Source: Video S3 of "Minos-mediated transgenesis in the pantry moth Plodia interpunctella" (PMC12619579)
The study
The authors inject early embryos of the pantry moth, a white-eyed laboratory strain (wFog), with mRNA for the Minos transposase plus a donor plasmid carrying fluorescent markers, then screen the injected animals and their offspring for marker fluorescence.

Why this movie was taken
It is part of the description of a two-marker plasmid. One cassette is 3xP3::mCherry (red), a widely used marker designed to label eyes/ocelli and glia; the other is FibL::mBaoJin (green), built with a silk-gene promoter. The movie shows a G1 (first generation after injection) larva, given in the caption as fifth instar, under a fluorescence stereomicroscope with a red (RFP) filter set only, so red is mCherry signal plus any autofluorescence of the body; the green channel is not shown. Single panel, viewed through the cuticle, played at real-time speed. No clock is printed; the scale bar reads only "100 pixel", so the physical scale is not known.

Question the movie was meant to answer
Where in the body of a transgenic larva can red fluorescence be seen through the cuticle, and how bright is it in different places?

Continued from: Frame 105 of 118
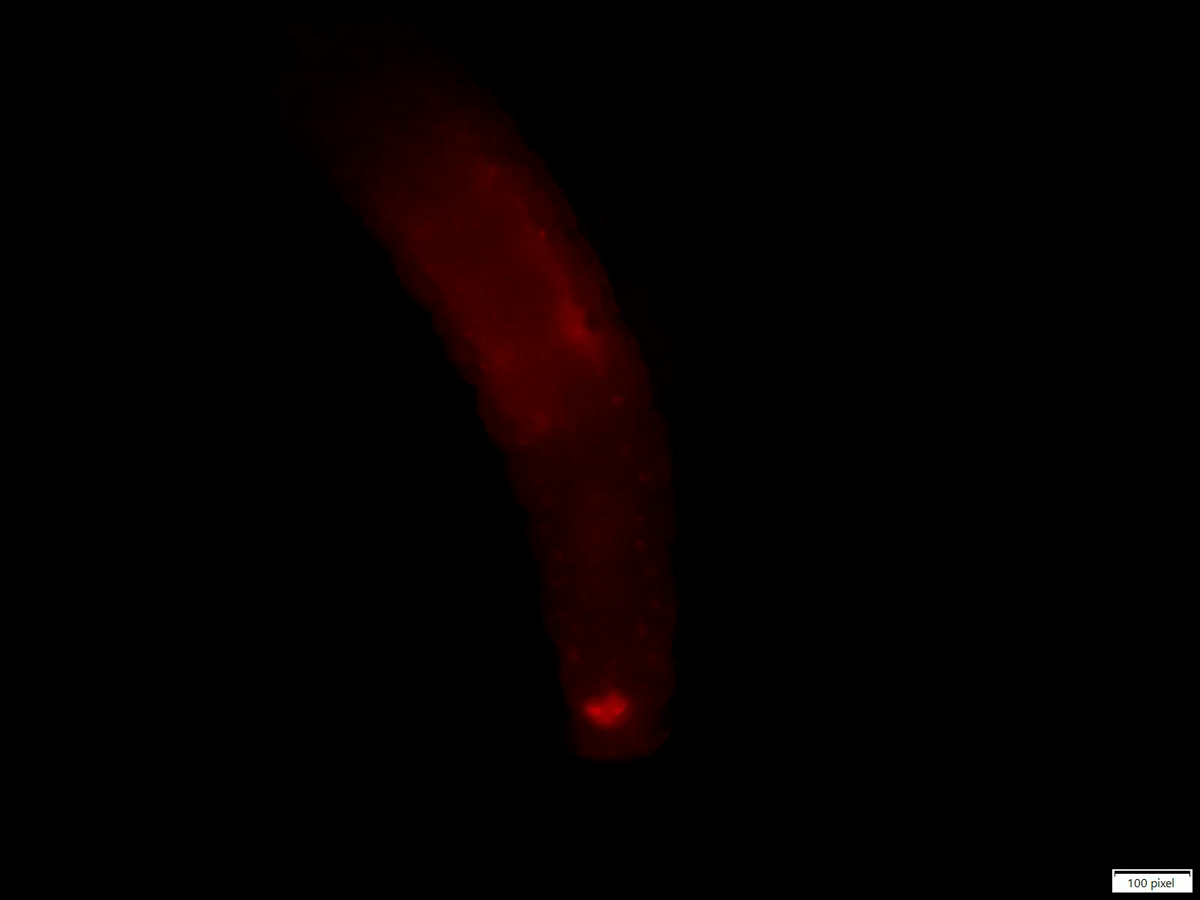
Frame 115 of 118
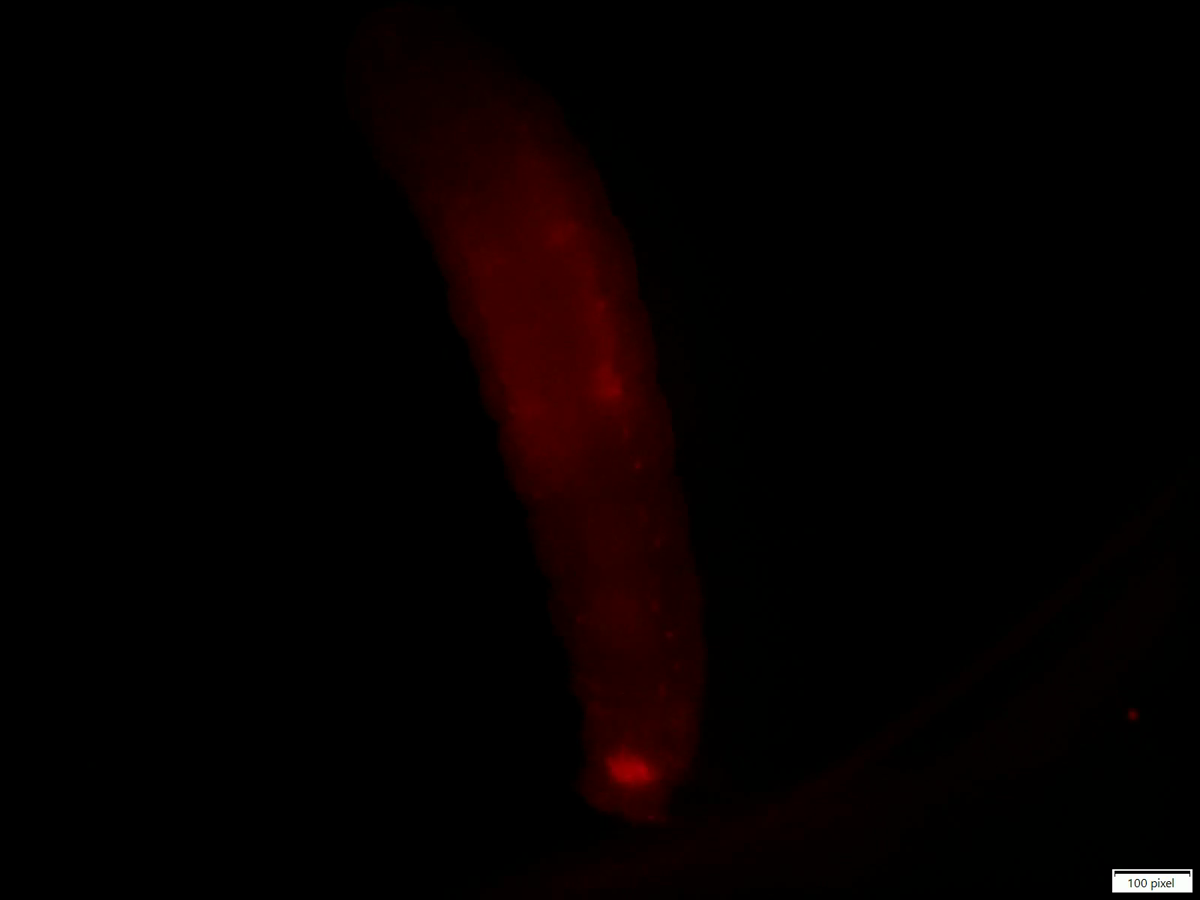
The larva turns its head to one flank and then makes its fourth forward step. The trunk first broadens and shortens while the head hardly gains; then the head pushes out and the trunk slims and follows. The dish's rim and a speck move the opposite way, so relative to the dish the larva advances further than its path in view suggests. During the last push the head gains about one body width on the dish.

The two source lobes stay across the head's axis as it turns, so their arrangement rotates with the head, as paired, mCherry-containing brain lobes should. Smear and defocus stretch the source lengthwise during the push, and it ends as a crosswise oval without a clear notch.

On one side of the head, a curved strand runs forward from near the source to a bright point or short line at the rim, and the two keep their connection as the head turns. This is one of the clearest views of the probable path from brain through the nerve to the stemmata, and it shows the rim signal as part of the head rather than an appendage flicking on its own.

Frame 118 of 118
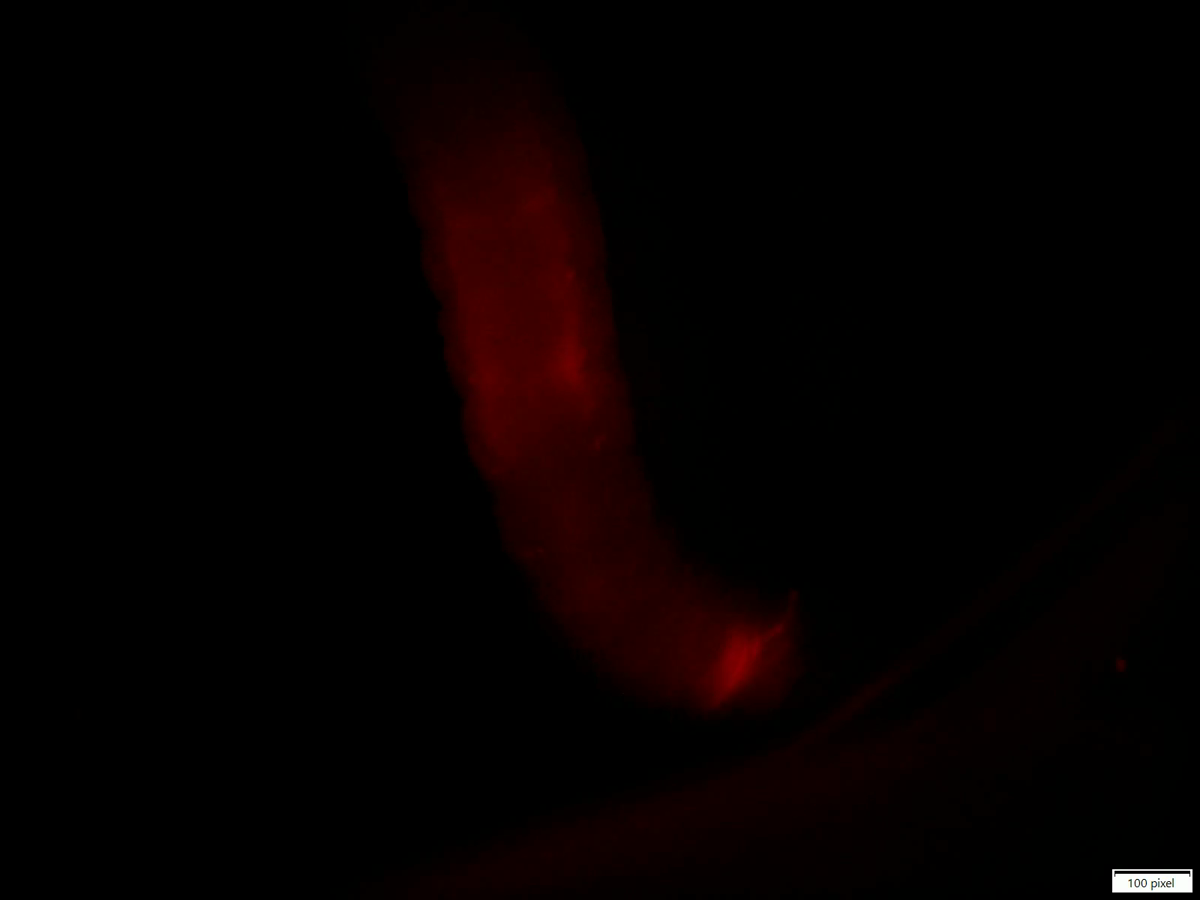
The larva ends with another fast turn of its head. It hardly moves at first, then the head starts toward one flank and sweeps quickly into a hook, as longitudinal muscles on the inner flank probably shorten. The trunk appears to slide back, but the dish speck moves toward the tail by about as much, so the trunk is carried rather than retreating.

The source stretches into a streaked band along the sweep, and the stemmata and nerve at the rim into a kinked line. Both are mostly smear, so this last view does not help separate brain lobes.

Overall, the largest bright signal is one compact source at the back of the head, most likely mCherry in the brain. The tiny point at the rim, probably stemmata, can peak as bright when sharp. The trunk shows a dimmer silk-gland region, probably from mCherry switched on by the FibL promoter, and faint flank spots. Without a non-transgenic larva for comparison, autofluorescence is not formally excluded for any of these.

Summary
This larva inherited a Minos insertion, so its cells should carry 3xP3::mCherry, but only tissues that activate 3xP3, or are driven by a nearby promoter, should make it. Throughout, one compact source at the back of the head is the largest bright structure. Its apparent shape changes too fast for reporter synthesis, so turning, smear and focus must explain it.

The larva starts in a hook (frame 1), then swings its head repeatedly from flank to flank, probably by alternating body-wall muscles against pressurised hemolymph. Between swings it makes four forward crawling steps (about frames 24–28, 70–75, 95–103 and 109–115). In each, the trunk shortens and broadens first and the head pushes out afterwards. The third carries head and trunk about one and a half body widths over a still dish. Where dish marks could be followed, the apparent backward slides of the trunk match the dish being moved. A last fast turn ends the movie (frame 118).

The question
Red signal is seen in four places. The largest bright one is a compact patch at the back of the head, about six times brighter than the plain front trunk in sharp frames. A notched or two-lobed form in slower views (frames 63, 91, 105) suits mCherry in paired brain lobes. A tiny point at the side of the head, joined to the patch by a dim curved strand (frames 28, 53, 107–111), is probably the stemmata and their nerve; when sharp it peaks as bright as the patch or slightly brighter (frames 47, 53, 61). A stretch of abdomen with an abrupt front edge and a flank streak, about three to four times the front trunk when well lit and in focus, matches the FibL-driven silk-gland pattern. Small flank spots are faint. These ratios compare recorded image values, and depth, focus and uneven lighting affect them. The rear end is dim, and without a non-transgenic sibling, autofluorescence is not formally excluded.

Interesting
1. The eye signal is small and easily missed, because it is sharp only in some views and smears into a line when the head turns, whereas the brain patch shows throughout. The brain may therefore be the easier screening landmark in a moving late larva. Confidence is moderate to high, because other larvae with these cassettes show the same patch, nerves and ocelli. Image a still head from above and both sides, then section it with glial and photoreceptor markers.

2. Flank spots recur but are unevenly spaced and crowd toward the head (frame 91). They could be glia at sensory organs, or autofluorescent bristle bases or spiracle rims. Confidence is high that they belong to the larva, low on identity. Compare non-transgenic siblings and stain dissected body wall for mCherry and neurons.

3. The abdominal region suggests that one cassette's promoter can act on the other. The authors label a similar red signal in their G2 larvae as FibL cross-activation of mCherry in silk glands, and FibL transcripts in Plodia are confined to the posterior silk glands beside the gut in abdominal segments three to five (PMC12661448). Confidence is moderate to high for silk gland, lower for the cause, because mBaoJin could also leak into this filter. Image dissected glands in both channels, with single-marker larvae and mCherry transcript staining as controls.

